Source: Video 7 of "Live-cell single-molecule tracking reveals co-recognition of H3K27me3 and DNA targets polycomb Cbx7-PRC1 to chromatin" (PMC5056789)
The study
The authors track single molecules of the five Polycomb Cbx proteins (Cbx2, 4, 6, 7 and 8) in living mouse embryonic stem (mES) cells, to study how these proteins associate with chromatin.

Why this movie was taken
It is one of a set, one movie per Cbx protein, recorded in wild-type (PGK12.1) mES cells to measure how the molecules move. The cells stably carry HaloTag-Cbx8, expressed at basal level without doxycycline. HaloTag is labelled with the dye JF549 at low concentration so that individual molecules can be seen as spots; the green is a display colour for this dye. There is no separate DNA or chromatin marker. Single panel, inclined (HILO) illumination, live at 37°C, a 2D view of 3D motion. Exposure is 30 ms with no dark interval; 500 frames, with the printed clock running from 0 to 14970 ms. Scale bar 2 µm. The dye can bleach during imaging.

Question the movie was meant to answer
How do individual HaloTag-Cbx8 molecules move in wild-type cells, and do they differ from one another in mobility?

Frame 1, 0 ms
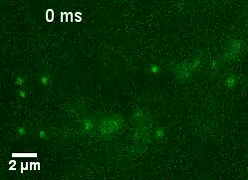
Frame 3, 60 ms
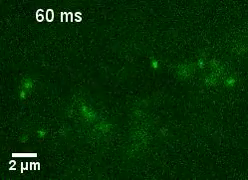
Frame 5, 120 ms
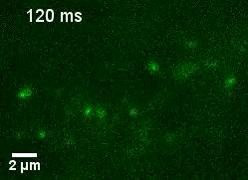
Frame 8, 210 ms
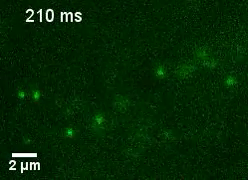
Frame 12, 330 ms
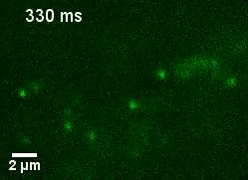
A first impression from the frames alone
Multi-second holds belong to the first part of the movie; later holds are short even though newcomers keep arriving. Seen: apart from the fixed peripheral signal, the followed holds lasting several seconds all begin by about 3540 ms and end by about 8400 ms. Later compact holds mostly last about 0.2-0.5 s, with one dim hold of at least 0.6 s, while other newcomers creep or spread. Established: a bound molecule stays in the illuminated slab and bleaches, whereas mobile or out-of-plane molecules can replenish it. Inference: bleaching may selectively remove the stably bound labelled pool, so the observed mix of mobilities shifts toward short contacts with time. The biology need not change, but tracks pooled over the movie would understate stable binding. Small numbers could also produce this pattern.

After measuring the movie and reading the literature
Long Cbx8 stops vanish early; roaming molecules persist
In this one cell, Cbx8 molecules that stay put for a second or more are seen only in the first half of the movie while short-lived visitors keep appearing, most likely because parked molecules bleach under the laser and roaming ones are partly replaced, although the bleaching cause itself was not tested.

What could not be tested comes first. There is no laser-dose series and no second wild-type Cbx8 cell, so bleaching as the cause is inferred. The check across other Cbx movies came out mixed.

What is seen: in this one cell, HaloTag-Cbx8 molecules that stay put for a second or more all belong to the first half. Eleven such holds start in the first 200 frames and none in the last 300, while short-lived spots keep appearing. Real holds pasted into late frames are recovered, so the tracker is not blind there. One dim late hold near 1 s shows only at a very low threshold, and a few dim long tracks start after 3.54 s. The bound-like share of spots falls from 0.61 to 0.23; it falls in all nine settings tried, but the interval excludes zero in only four.

The likely cause is that parked molecules stay in the light and bleach while roaming ones are partly replaced from outside the layer. H2A, mostly parked, disappears with almost no replacement. Cbx7 repeats the fall, 0.65 to 0.19. Cbx2 does not (0.47 to 0.49), and the Cbx8/Y-Eed rescue moves the other way, 0.62 to 0.95, on eight late tracks. So 2 of 4 Cbx movies show it. A simulation shows a fall only when the outside pool is spared from bleaching; whether that differs between these cells is unknown.

The reader's reasoning needs one correction. Bleaching should remove old holds, but in the simulation it barely shortens new ones. Late newcomers nevertheless have few long holds: 1 of 93 against 7.8 expected over three Cbx movies. Much of this contrast comes from early 'arrivals' that are old spots crossing the threshold, as H2A shows. Arrivals on a dark site leave 1 against 5.0 expected, p=0.016 pooled, p=0.076 without this movie and p=0.25 in it alone. Chance or a less binding-competent pool remain open.

The effect on the paper's numbers looks small here. It tracks frames 1 to 500 together and reports 26% bound; my rough share is 0.25 pooled and 0.30 in the first half. The figures that show Cbx8 plot pooled histograms or fractions, never against time. The nearest known case is histone H1, whose immobile part is bleached out of FCS. What is left as new is a small, frame-resolved example, useful as a caution rather than new biology.

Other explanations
1) Small numbers or cell-to-cell chance: about 0.2. Dark-site arrivals p=0.25 in the main movie; 2 of 4 Cbx movies do not repeat it. Against: strong in Cbx7. 2) Tracking artefact: about 0.05. Early re-linked and threshold-crossing spots inflate the early count, but late implants are recovered. 3) Focus or nuclear movement: about 0.08. Fixed peripheral signal stays at x231-233,y43-44 and long spots drift 1-3 px, against lateral motion; axial drift not testable. 4) Real change in binding, or replenishing molecules less able to bind: about 0.07 as main cause; would explain missing late long holds; not testable without a dose series. 5) Dark-state recovery of bound dye creating early 'arrivals': a possible component, not separable here.

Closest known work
Nearest opened: PMC4053610 (passages): in FCS of linker histone H1 the immobile fraction was eliminated and its size estimated from the initial photobleaching. Same idea: the bound pool bleaches and what is left is mobile. Differs: ensemble FCS, another protein. PMC5482060 (passages): with fast acquisition bleaching dominates and the most stable binding is no longer recorded; about residence time and interval, not frame number within a movie. PMC5809147 Spot-On (passages): bound molecules remain until they bleach, free ones leave focus; the opposite-direction bias. PMC9451534 (passages): defocalisation state bias. PMC5970213 (passages): PcG follow-up, dwell times corrected for bleaching. Left as new: only the frame-resolved case in single-molecule tracks of Cbx8 and Cbx7. Searches 17, 18, 23, 24, 25, 29, 32, 34 (titles and abstracts) gave no paper plotting this.

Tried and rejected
Late loss of sensitivity (rejected by implants). Repeated frames (none). Link radius and gap (direction stable, p varies). Generality across Cbx movies (not supported: Cbx2 flat, Cbx8/Y-Eed reversed). Treating every track not in frame 1 as a newcomer (rejected: H2A has 7 long tracks starting after frame 50, all on already lit sites). Large bias in the pooled fraction (not supported: pooled 0.25 vs first half 0.30). NLS as a test (too sparse).

